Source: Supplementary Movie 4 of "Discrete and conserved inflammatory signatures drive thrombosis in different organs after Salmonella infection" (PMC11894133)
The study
The authors infect mice with an attenuated Salmonella Typhimurium strain (SL3261, ΔaroA) and compare the spleen and liver, asking which cells and inflammatory signals are involved in blood clotting (thrombosis) in each organ.

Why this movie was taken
It is part of a set of intravital recordings, from non-infected and infected mice, made to look at blood and immune cells in living tissue. A male C57BL/6 mouse was injected intraperitoneally with 5 × 10^5 bacteria; 24 hours later it was anaesthetised and its spleen imaged on an inverted Leica SP8 microscope. The single field of view includes a blood vessel, not outlined or labelled. Fluorescent antibodies were injected intravenously 30 min before imaging: red, CD49b (used here to show platelets, though not specific to them); blue, Ly6G (neutrophils); grey/white, F4/80 (monocytic cells and macrophages). The printed clock runs from 0 to about 11 min 27 s; about 73 distinct frames, so roughly 9.5 s apart. Scale bar 25 µm.

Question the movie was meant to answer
Where are the red, blue and grey signals in and around the spleen vessel, how do they move, and what contact, if any, do they have with one another over time?

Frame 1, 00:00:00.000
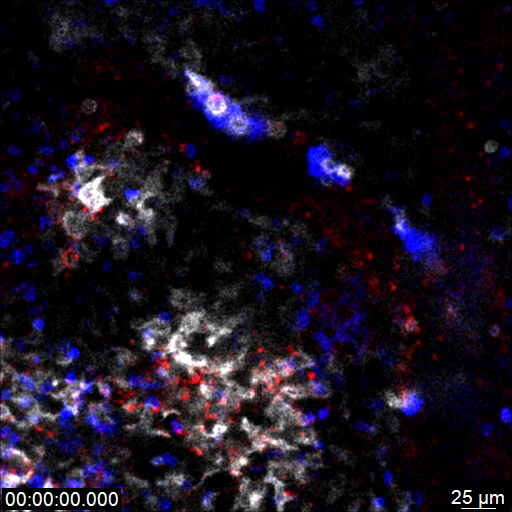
The mouse spleen filters blood through an open circulation: in the red pulp, blood leaves the vessels, percolates through a macrophage mesh and re-enters through slit-walled sinuses. Red pulp macrophages clear old red cells and trap bacteria, while neutrophils, monocytes and platelets pass through or pause there. In a non-infected spleen, platelets are stored without clotting. Here, 24 hours after Salmonella, the experiment asks whether these cells gather and stick together.

The tissue is already rich in leukocytes. Branched F4/80+ cells form a dense network, probably red pulp, with single round Ly6G+ neutrophils in its gaps. CD49b signal is concentrated there as specks a few micrometres across, small enough for platelets or little clumps of them; one cell-sized CD49b ring nearby is more likely an NK cell.

Away from this mesh, Ly6G signal forms three compact masses in a broken line, the longest about 65 µm, so too large for single neutrophils. Rounded F4/80+ cells, probably monocytes, lie on or against two of them, whereas CD49b there is sparse. The alignment suggests that the masses lie in or along the vessel, but its wall is unmarked. One frame cannot show whether they are anchored or whether overlapping signals mean true contact.

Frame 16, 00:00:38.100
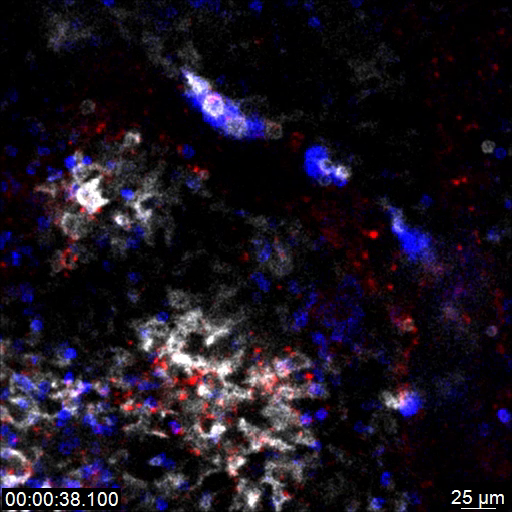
The Ly6G+ masses are holding their place: over 38 seconds all three keep their outlines and spacing, apart from a slight shift shared by the whole tissue. The round F4/80+ cells on two of them stay too, so this is more than a chance overlap of passing cells. Firm adhesion, to each other or to a vessel wall, is probable, although stalled flow would look the same. The F4/80+ network and most neutrophils within it are also nearly still, as expected of resident macrophages and paused neutrophils over so short a time.

CD49b+ particles show two behaviours. Many in the red pulp mesh persist, probably platelets held there. On the far side of the third mass, away from the mesh, many specks differ from one time point to the next, probably platelets carried by blood too fast to track here, but at least four keep their positions at all five time points, so a few are retained there as well. On the mesh side, a bright speck now sits about 15 µm from the third mass, where none was seen 10 seconds earlier. None is seen to join a mass.

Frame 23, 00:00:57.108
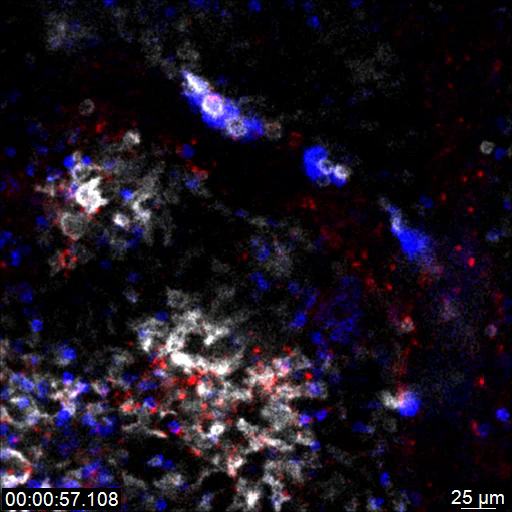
Blood still seems to be moving past the Ly6G+ masses, which weakens stalled flow as the reason they stay put, at least if they share the same channel. The bright CD49b+ speck near the third mass is gone within 10 seconds, without visibly joining it. On the mass's far side, away from the red pulp, the brightest specks change from one time point to the next, as expected of circulating platelets, while a few fainter ones stay exactly where they were. All three masses and their round F4/80+ cells stay fixed, so adhesion is the better guess.

Between the third mass and the red pulp mesh, several fainter CD49b+ specks hold their positions throughout, so platelets are probably retained in all three places: the mesh, its border and the far side. Nearby, a smaller cluster, about 30 µm across, keeps Ly6G, F4/80 and CD49b signals side by side for the whole interval. This is the clearest candidate so far for lasting three-way contact, although a single optical plane cannot prove that membranes touch.

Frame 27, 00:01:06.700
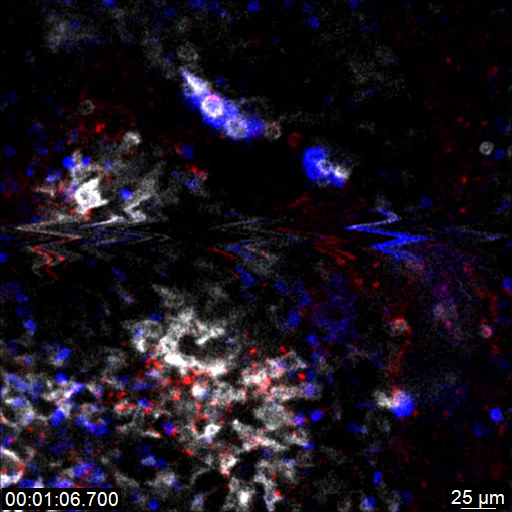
The spleen was jolted sideways during this scan, probably by a breath or twitch of the mouse. Ly6G, F4/80 and CD49b signals zigzag together in one narrow band, so the third mass has not deformed or crawled, and its contacts cannot be judged here.

The jolt shows no sign of having dislodged the cells. Tissue scanned afterwards lies about 4 µm to one side, and the small three-way cluster has shifted with it, its Ly6G, F4/80 and CD49b parts still side by side. That fits cells held in the tissue but does not prove they are bound to each other. The first two masses, scanned before the jolt, keep their round F4/80+ cells. One on the longest mass still carries CD49b signal on its rim, possibly a platelet stuck there.

On the far side, several bright CD49b+ specks outside the distorted band are gone, while a round F4/80+ cell and its Ly6G+ neighbour remain. Some leukocytes are therefore probably held there while platelets pass.

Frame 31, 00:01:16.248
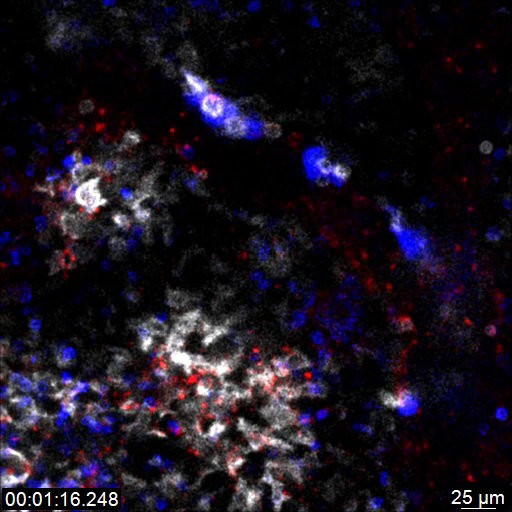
The Ly6G+ masses and their companions have come through the jolt still attached to the tissue. The displaced part of the spleen has sprung back about 4 µm, and the third mass is whole again, a tapered body with F4/80 signal at its narrow tip. Brief shaking would not test adhesion as hard as steady flow does, so this supports anchoring only modestly. The small cluster also returned with its Ly6G, F4/80 and CD49b parts in the same arrangement, and the CD49b+ strand leading from it to a neighbouring CD49b-rimmed cell persists, possibly platelets held along a surface.

On the longest mass, the CD49b-marked F4/80+ cell keeps its rim signal, favouring a bound platelet over one passing by, though CD49b on the cell itself remains possible.

On the far side, some CD49b+ specks have changed, but a few occupy the same places as before the jolt. The mixture of held and passing platelets there has therefore survived the shaking too. No mass has visibly grown.

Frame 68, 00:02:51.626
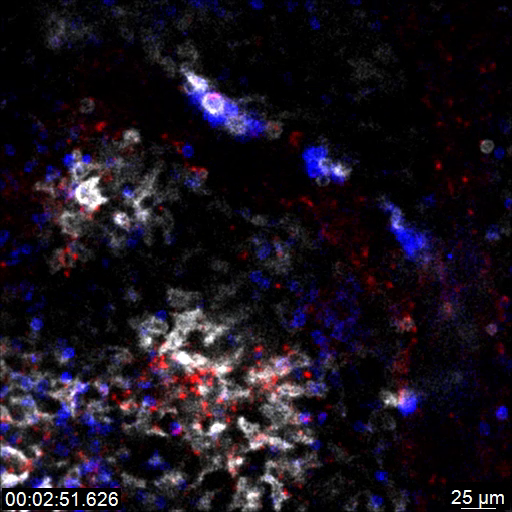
The neutrophil-rich masses are neither growing nor breaking up: over another 95 seconds all three keep their places and near-constant outlines, and most of their F4/80+ companions stay with them. The CD49b-marked cell on the longest mass is still there, now for almost three minutes, so this contact is long-lived even if its CD49b label is the cell's own. The small three-way cluster also persists. On the far side, passing CD49b+ specks come and go between several that hold fixed positions, and none visibly builds up on the masses, so platelets can pass nearby without being recruited at a detectable rate.

In the red pulp mesh, CD49b+ specks stay crowded beside bright F4/80+ cells, and by 2:51 they cover noticeably more of the mesh than at 1:54. One Ly6G+ cell keeps a CD49b patch at its edge throughout, probably a neutrophil with a platelet attached. Most neutrophils there move less than their own diameter, but one bright Ly6G+ cell appears among them only at 2:23, probably passing through. At the mesh border, F4/80+ cells gradually change outline, with one gap narrowing and another opening beside it. This could be slow macrophage reshaping or slight focal drift, and drift could also explain the stronger CD49b signal.

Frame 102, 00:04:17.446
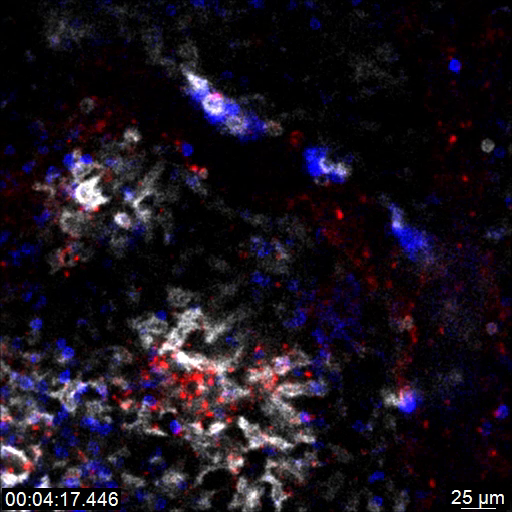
A neutrophil has now slowed and stopped on the far side, probably on the vessel wall, next to a CD49b+ speck that was already held there. The bright round Ly6G+ cell appears by 3:01, sits for about 10 seconds, moves some 15 µm in the next 10 seconds, then halts by 3:29 and stays to the end. The speck, probably an adherent platelet, had kept that position since before the cell arrived and lies against its edge throughout the stop; a second, fainter speck marks the opposite edge from 3:48. Platelet-supported arrest is therefore possible: activated platelets can bind neutrophils through P-selectin and PSGL-1 (PMC5116072). A shared sticky patch of wall would look the same.

A second Ly6G+ cell touches the first at 3:48, moves about 20 µm past it in 10 seconds if it is the same cell, and is gone by 4:08. In other vessels such slow rolling involves transient β2-integrin bonds, and fuller integrin activation gives arrest (PMC9564206). Other Ly6G+ cells appear for one time point only: a streak further along the far side and a cell about 20 µm from the longest mass at 3:29, and one in the red pulp at 4:08. Fast transit and adhesion coexist.

The three large masses, their F4/80+ companions and the small three-way cluster persist, and no arriving neutrophil joins them. In the mesh, CD49b signal becomes denser as the bordering F4/80+ cells change outline, from platelet retention or a slight change of focus.

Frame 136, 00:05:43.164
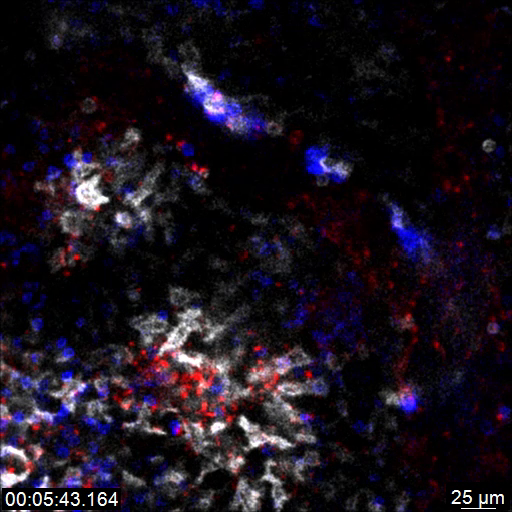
The neutrophil that had stopped on the far side has let go again, while the CD49b+ speck beside it has not. The cell is still in place at 4:36 but gone by 4:46, after pausing for a little over a minute; the speck keeps the same position at every time point to 5:43. The platelet, if it is one, was therefore bound to the wall or tissue rather than carried by the neutrophil, and its presence was not enough to hold the cell. The nearby round F4/80+ cell stays in focus, so focal drift is an unlikely explanation. The neutrophil probably detached into flow, though a crawl out of the optical plane would look similar. No mass gains a matching cell afterwards.

The three masses and the small three-way cluster have now lasted more than five minutes, far longer than that pause. The cells in them are therefore probably held by stronger or additional contacts. The CD49b patch on the first mass also remains, while far-side specks include both passing ones and several that stay put.

In the red pulp mesh, CD49b+ specks are crowded more densely against F4/80+ cells, with bright signal now covering about twice the area it did at 1:54. The number of separate specks has hardly changed, so existing spots have become brighter and more confluent. Platelets may be accumulating, but the bordering F4/80+ cells changed outline over the same minutes, so a shift of focus is also possible. The neutrophil with the CD49b patch keeps it.

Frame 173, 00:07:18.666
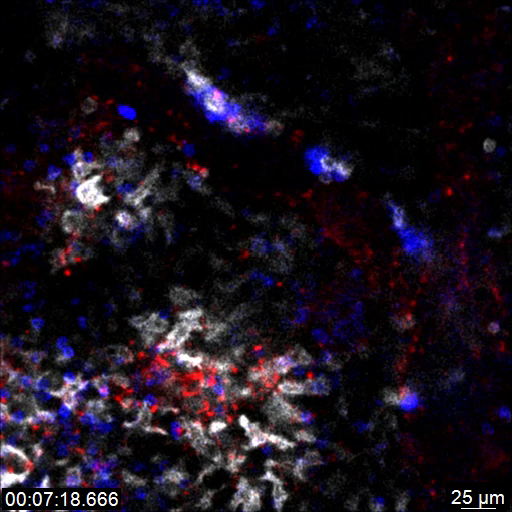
Neutrophils are still moving through the spleen while the established clusters hold. A bright Ly6G+ cell appears on the far side only at 6:02, close to where the earlier neutrophil stopped, and is gone within 10 seconds, so that site does not hold every cell that passes. Another, slightly elongated and about 15 µm long, sits between the upper F4/80+ network and the longest mass at 7:18. It was absent at 7:09, so it probably came with blood or moved in from another depth. It lies about 40 µm from the mass, and one sighting cannot show whether it has stopped.

The three masses and their F4/80+ companions have now lasted over seven minutes without growth. On the second mass, F4/80 signal changes outline slightly against Ly6G, perhaps slow reshaping of cells in lasting contact.

The three-way cluster also persists, but specks along its CD49b+ strand change position. My earlier reading of a fixed strand was too simple: platelets probably come and go there. In the mesh, the neutrophil with the CD49b patch keeps it at much the same size, so that contact is stable. The surrounding CD49b signal has levelled off after its earlier rise, and its specks rearrange without further expansion.

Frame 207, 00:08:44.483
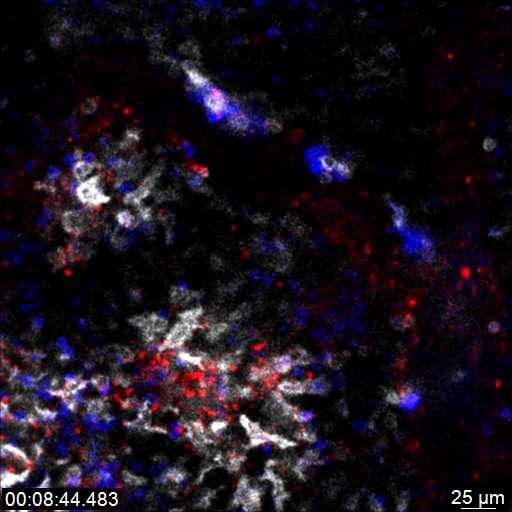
The bright neutrophil near the upper F4/80+ network was passing through, not settling: it is gone by 7:28, so it stayed in view for less than 20 seconds. CD49b+ specks come and go in the same area, including two at 8:44 close to where it lay, so blood probably reaches this area too, although a move out of the optical plane is possible for the cell. At 7:37 another elongated Ly6G+ cell lies only about 20 µm from the Ly6G+ member of the first three-way cluster, with a CD49b+ speck at its edge, and is gone 10 seconds later without joining.

The longest mass shows two kinds of contact. Its round F4/80+ cell still carries its CD49b patch after more than eight minutes, while smaller specks further along appear and vanish. Platelets may therefore touch the mass briefly without accumulating.

At the edge of the upper network, a short row of CD49b+ specks stays beside a CD49b-rimmed F4/80+ cell and dimmer Ly6G+ signal throughout, a second candidate for lasting three-way contact. CD49b there is now close to twice its level at the start, so platelets may be collecting, but F4/80 has brightened too and the cell may have come into better focus. The three masses and the first small cluster persist without growth. On the far side, a CD49b+ spot about 6 µm across appears only at 8:44, possibly a small platelet clump, with no sign yet that it is attached.

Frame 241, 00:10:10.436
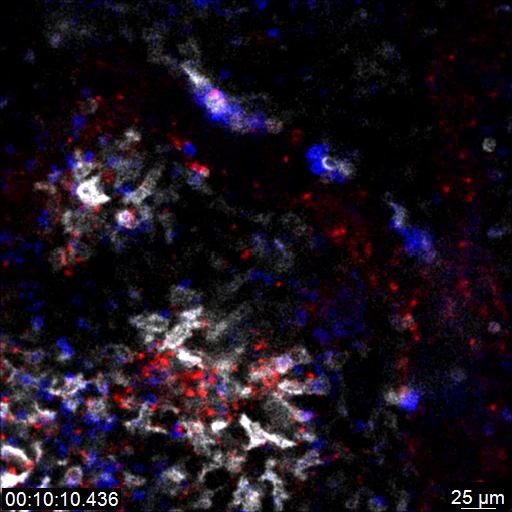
Platelets are probably being caught briefly where blood skirts the red pulp, while the large neutrophil-rich masses stay as they were. The 6 µm CD49b+ spot on the far side was passing through: it is gone by 8:54, so it was not an attached clump. Another speck, beside a round F4/80+ cell between the third mass and the small three-way cluster, holds its place throughout, and by 10:10 more specks line that cell's edge. Between the second and third masses and the mesh, a few specks also become brighter. Probably some platelets pause here, but late sightings cannot show lasting capture, and slight focal change could brighten specks.

A bright Ly6G+ cell appears only at 9:51, about 20 µm from the longest mass and over 30 µm from the second, and is gone by 10:01, again without visibly joining.

In the upper network, a round F4/80+ cell shows more CD49b signal, perhaps from platelet contact or rotation. CD49b also keeps strengthening at the second three-way site on that network's edge. The three masses and the first three-way cluster persist after ten minutes without growth, so any platelet gain is at the F4/80+ network, not on the masses.

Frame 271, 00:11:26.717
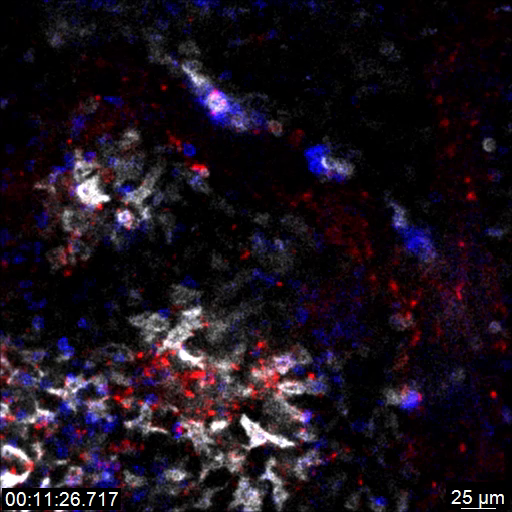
The spleen ends the recording with lasting leukocyte contacts beside ongoing cell traffic. A bright Ly6G+ cell appears on the far side only at 10:20; another, elongated, lies within about 10 µm of the second mass's edge only at 10:48. Both are gone by the next time point, so even close passage does not visibly lead to capture.

The speck beside the round F4/80+ cell holds its place for another 76 seconds, which strengthens platelet retention there, while its neighbours rearrange. The brightest speck between the second and third masses is gone by 10:20, so that brightening did not mean capture. On the far side, many specks still change, but a few occupy positions they have held since the first minute, probably platelets stuck to the wall beside moving blood.

The CD49b-marked F4/80+ cell on the longest mass has lasted over 11 minutes. In the first three-way cluster, CD49b now also dots the Ly6G+ cell's edge, possibly a shifted or added platelet. At the second three-way site, CD49b has about doubled since the start.

The clusters all existed at the start, so the movie shows their persistence and at most local CD49b gain, not their formation. Without a fibrin or vessel-wall marker, it cannot show whether they are clots.

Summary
The spleen's open circulation brings blood cells against a macrophage mesh, where some are retained and others pass. Twenty-four hours after Salmonella, F4/80+ cells in probable red pulp sit among neutrophils and crowded CD49b+ specks, probably platelets. Three Ly6G+ masses, the longest about 65–75 µm, were present at 0:00 and kept their places to 11:27, with most of their F4/80+ companions. They stayed attached through a tissue jolt at 1:07. They did not grow; their Ly6G signal dimmed, but so did that of neutrophils in the mesh, while newly arriving neutrophils stayed bright, so bleaching or focal drift explains this better than cell loss.

Traffic continued around them. One neutrophil appeared by 3:01, stopped for a little over a minute beside a CD49b+ speck already held there, and was gone by 4:46, leaving the speck behind. Others appeared briefly, for example at 3:29, 6:02, 7:18, 7:37, 9:51, 10:20 and 10:48, without visibly joining a mass. On the far side, passing CD49b+ specks moved among a few that stayed fixed for the whole recording. In the mesh, bright CD49b area about doubled between 1:54 and 5:43, then levelled off. Probably, local adhesion holds selected cells while blood keeps moving.

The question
The movie answers this partly. CD49b is densest among F4/80+ cells in the mesh. On the far side, sparser CD49b signal fills a straight-edged lane roughly 50 µm wide, probably the vessel lumen, with both held and moving specks. The third mass abuts this lane; the first two lie outside it. Ly6G marks scattered neutrophils and the three masses, which carry F4/80+ signal throughout (0:00, 4:17, 11:27). Lasting CD49b–Ly6G–F4/80 apposition is clearest in one small cluster (0:00, 1:07, 4:17, 7:18, 11:27), at a second site on the upper network's edge where CD49b roughly doubles, and on the longest mass, where an F4/80+ cell keeps its CD49b patch. The neutrophil–speck contact of 3:29–4:36 was temporary. The unmarked vessel wall, single plane and 9.5-second sampling leave membrane contact and fast paths unresolved. Clot formation cannot be judged without fibrin. In the study's non-infected spleen recording, CD49b also crowds among F4/80+ cells, but no comparable Ly6G mass is seen; another infected field has similar masses carrying F4/80+ cells. These few fields, one of them only seconds long, suggest but cannot establish an infection effect.

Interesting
1. The Ly6G+ masses show few neutrophil outlines, although round F4/80+ rings on them are distinct. They could be packed neutrophils, NETs or Ly6G material taken up by other cells. Confidence in the appearance is moderate, but low in any cause. Test with z-stacks, nuclear and citrullinated-histone stains, a neutrophil reporter and isotype antibody.

2. F4/80+ cells at the mesh border change from a ring around a gap (0:00) to a broken, angled arrangement (4:17 onward), while CD49b+ signal beneath becomes denser and more confluent. Macrophages may be reshaping as they retain platelets; in rats given LPS, large platelet aggregates lie against splenic marginal-zone macrophages, and macrophage depletion reduces them there but less in red pulp (PMC6927931). Confidence in the rise is fairly high, but low in its cause: focus may have shifted, and a non-infected spleen labelled for GPIb also brightens during longer imaging. Test with time-lapse z-stacks, CD41 labelling and macrophage depletion.

3. One neutrophil stopped against a CD49b+ speck that was there before it came and after it left, beside clusters lasting over 11 minutes. Wall-bound platelets may give brief footholds, while long-lived clusters use extra adhesion, such as platelet P-selectin or leukocyte integrins. Confidence in the sequence is high, but low in the mechanism, since it was seen once and a neutrophil at 6:02 passed close by without stopping. Test with blocking antibodies during faster imaging with a vessel marker.

